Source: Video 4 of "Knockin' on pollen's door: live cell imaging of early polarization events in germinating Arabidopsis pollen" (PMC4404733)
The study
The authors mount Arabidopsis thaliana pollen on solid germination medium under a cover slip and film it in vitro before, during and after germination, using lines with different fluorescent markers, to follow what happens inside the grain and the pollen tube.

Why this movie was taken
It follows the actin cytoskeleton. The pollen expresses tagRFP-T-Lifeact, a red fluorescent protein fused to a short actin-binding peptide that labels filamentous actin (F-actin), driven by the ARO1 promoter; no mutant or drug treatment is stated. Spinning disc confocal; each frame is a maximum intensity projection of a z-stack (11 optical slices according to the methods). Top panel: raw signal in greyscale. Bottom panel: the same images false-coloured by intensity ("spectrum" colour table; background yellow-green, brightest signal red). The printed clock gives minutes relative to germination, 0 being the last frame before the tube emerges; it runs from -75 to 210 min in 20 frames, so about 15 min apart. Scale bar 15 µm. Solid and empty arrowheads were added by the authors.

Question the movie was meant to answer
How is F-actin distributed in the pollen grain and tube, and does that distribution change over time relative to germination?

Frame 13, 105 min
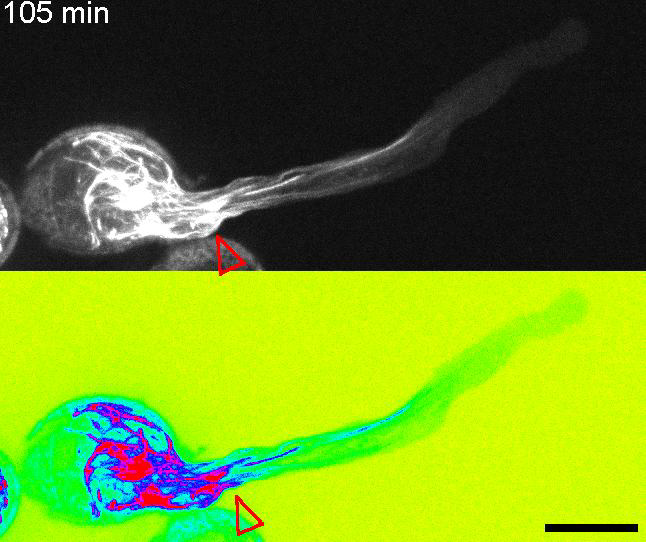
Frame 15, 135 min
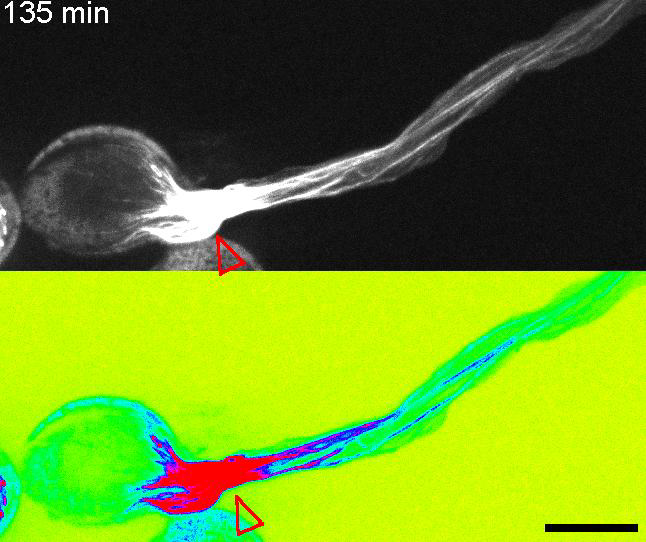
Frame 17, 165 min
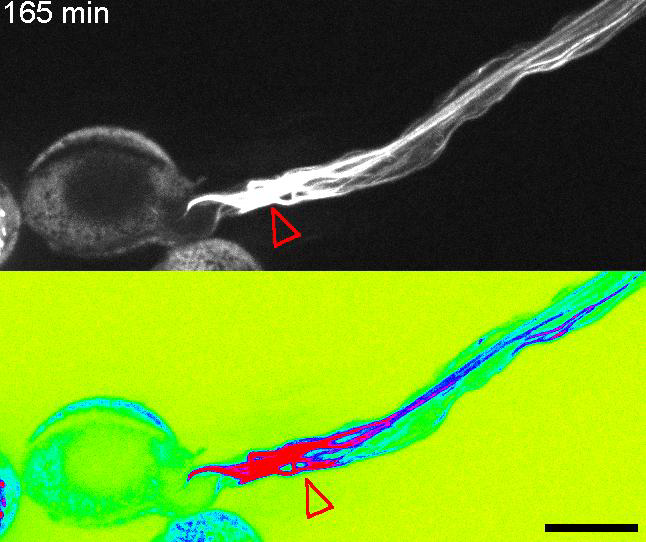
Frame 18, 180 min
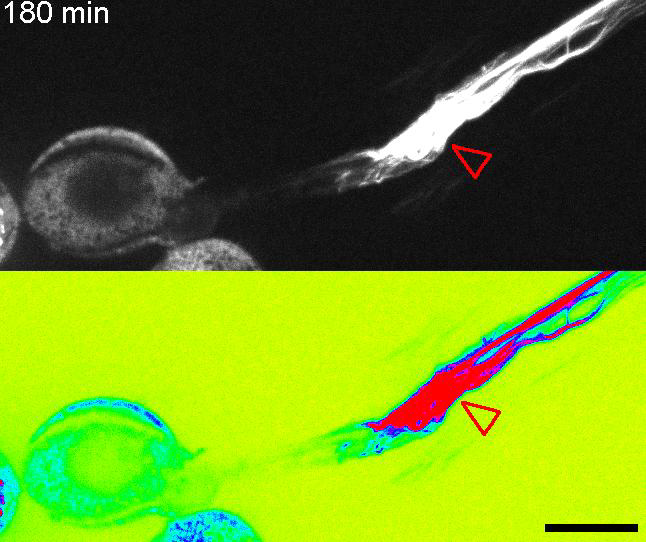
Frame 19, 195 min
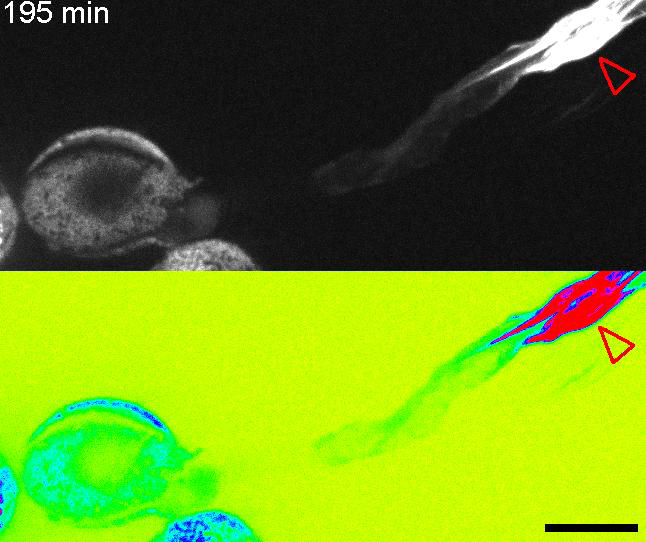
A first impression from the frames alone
Dense F-actin mass forms at the tube base and travels down the tube in steps. Seen: bundles accumulate at the base from 90-105 min, saturate by 120-135, barely move to 150, shift to 165, jump about 28 µm in each of the next two intervals, then stop at 210 with the rear splaying slightly backward. The authors' open arrowheads track it. Inference: a moving mass of this kind could surround the vegetative nucleus and sperm cells and travel with them, or be the rear of the whole cytoplasm. The pause before exit and the later stall are unexplained by steady cytoplasm migration.

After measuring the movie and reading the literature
Pollen actin packs at neck, then moves out
In one filmed pollen grain, actin cables bunch up at the neck of the new tube and then move down the tube as a dense mass; the authors already describe this, and it may mark the back end of the cell's contents leaving the grain, though the cause was not tested.

The travel is seen in one grain, the only Lifeact movie, and its cause cannot be tested here: nothing marks the nuclei, the cytoplasm or the fate of individual cables.

What is seen is clear. After germination the grain's actin cables collect at the neck of the tube, sit there, and then move down it as a dense mass. The rear of the mass is inside the grain at 105 min (-12 µm, the measuring limit), at -3.5 µm at 150, 7 at 165, 33.5 at 180, 61 at 195 and 60 at 210 min. The two large displacements are 27 and 28 µm, as the first reader said; afterwards the rear halts and its dim fringe spreads back about 5 µm. The grain stays put within 0.3 µm. The mass is clipped at white, so its density cannot be followed, and late on it runs to or near the field edge, so only its rear is known. With one image per 15 min, 'steps' means uneven displacements.

My preferred reading, about 60%, is that this is the back of the bulk cytoplasm leaving the grain. Grain signal falls from 125 to 46 as the neck fills and a vacuole-like area opens; when the mass leaves, the tube base drops from 118 to 4.8. Against it, a faint residue remains at 20-55 µm, and in Movie 5 the basal tube keeps granular contents to the end.

The alternative is that the mass carries the germ unit. For it, the neck mass is present when the unit should pass, and the sperm in Movie 5 (one grain) also advance fast and then hover. Against it, the rear of the mass clears the neck 60-75 min after this tube passed the entry lengths reported in the source (63 µm) and by Wang et al. (56 ± 12 µm). Those are borrowed averages, and the front of the mass had entered earlier, so carriage is not excluded. Nor is rebuilding of cables ahead of the mass.

The finding itself is not new. The authors write that the dense assembly of cables 'was shifted into the PT', citing this movie. Fig. 6 shows the neck mass in both tubes that reached rapid growth and not in the arrested one; Fig. 8 draws it around the germ unit. Only the displacements, pause and halt of one grain are added. A tube with both nuclei and actin marked would settle what travels with what.

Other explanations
1. The mass surrounds and travels with the male germ unit (about 20%).
For: the neck mass is present when the germ unit is expected to pass (tube 41-71 µm, 90-105 min), and the paper's Fig. 8E draws bundles around the entering unit. In Movie 5 (1 of 1 grain) the sperm pair's horizontal position advances about 36 µm between 105 and 120 min, and later hovers with forward and back shifts to 225 min, a pattern like the mass. Perinuclear actin is seen in the grain (Fig. 6A,B). At 210 min the mass is spindle-shaped with a darker inclusion.
Against: the rear of the mass clears the base only at 165-180 min, 60-75 min after this tube passed the reported entry lengths (63 ± 2.3 µm, source; 56 ± 12 µm SD, Wang 2024). This borrows population means. It concerns the rear only: by 150 min dense signal already reached 25 µm, so a germ unit could have gone ahead inside it. A late unit is not excluded.
2. Disassembly behind and assembly ahead, without transport (about 15%). Not testable: no photoconversion, 15 min sampling.
3. Lifeact-driven bundling exaggerates the mass (about 5% as sole cause; plausible contributor). The authors note that actin markers give different patterns; no independent marker here.
4. Drift or repeated frames: rejected for position. Display clipping: accepted as a limit on brightness.

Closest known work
Nearest: PMC4404733 (source, opened), the same event in words and in this movie. Left as new: only the measured displacements, pause and rear halt of one grain.
PMC11211427 (Wang 2024, opened in part): Lifeact with microtubules, nucleus tracking; actin enters the tube first, vegetative nucleus enters at 56.4 ± 11.8 µm and moves with backward runs and pauses. The passages read describe no travelling neck mass.
PMC7921805 (Schattner 2021, passages): saltatory sperm movement with pauses and reversals; similar motion, different object.
PMC8062503 (passages): first callose plug in Col-0 about 50 µm from the grain, within 3 h of germination, isolates basal cytoplasm; no actin mass. The blunt end here is at 20-22 µm, so the match to a plug is poor.
PMC3502330 (passages): first plug position varies between and sometimes within ecotypes.
PMC6321563 (passages): review of actin bundles; no travelling mass in the passages read.
PMC4883927 (Lifeact rings in germinating pollen, linked to the source): not available, not checked.

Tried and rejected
A first centreline drifted off the tube and was redrawn (a check replaced by). Mass brightness and total actin over time: rejected, the core is clipped and a neighbouring grain brightens. Centroid track: rejected, truncated by the field edge. A faint-rear threshold search sat at its lower limit and is not used; the blunt end at 20-22 µm is read by eye from the straightened strips. The false-colour panel as an unsaturated copy: also top-of-scale in the mass. Sperm positions in Movie 5 are horizontal projections, so path lengths are underestimated. Movie 1 (ARO1-GFP, low magnification) shows bright distal tube segments and dimmer grains late on, judged by eye only and not counted. Movie 3 ends at 27 min and cannot test this. Faint streaks beside the tube at 150-210 min look like optical ghosts and were ignored.

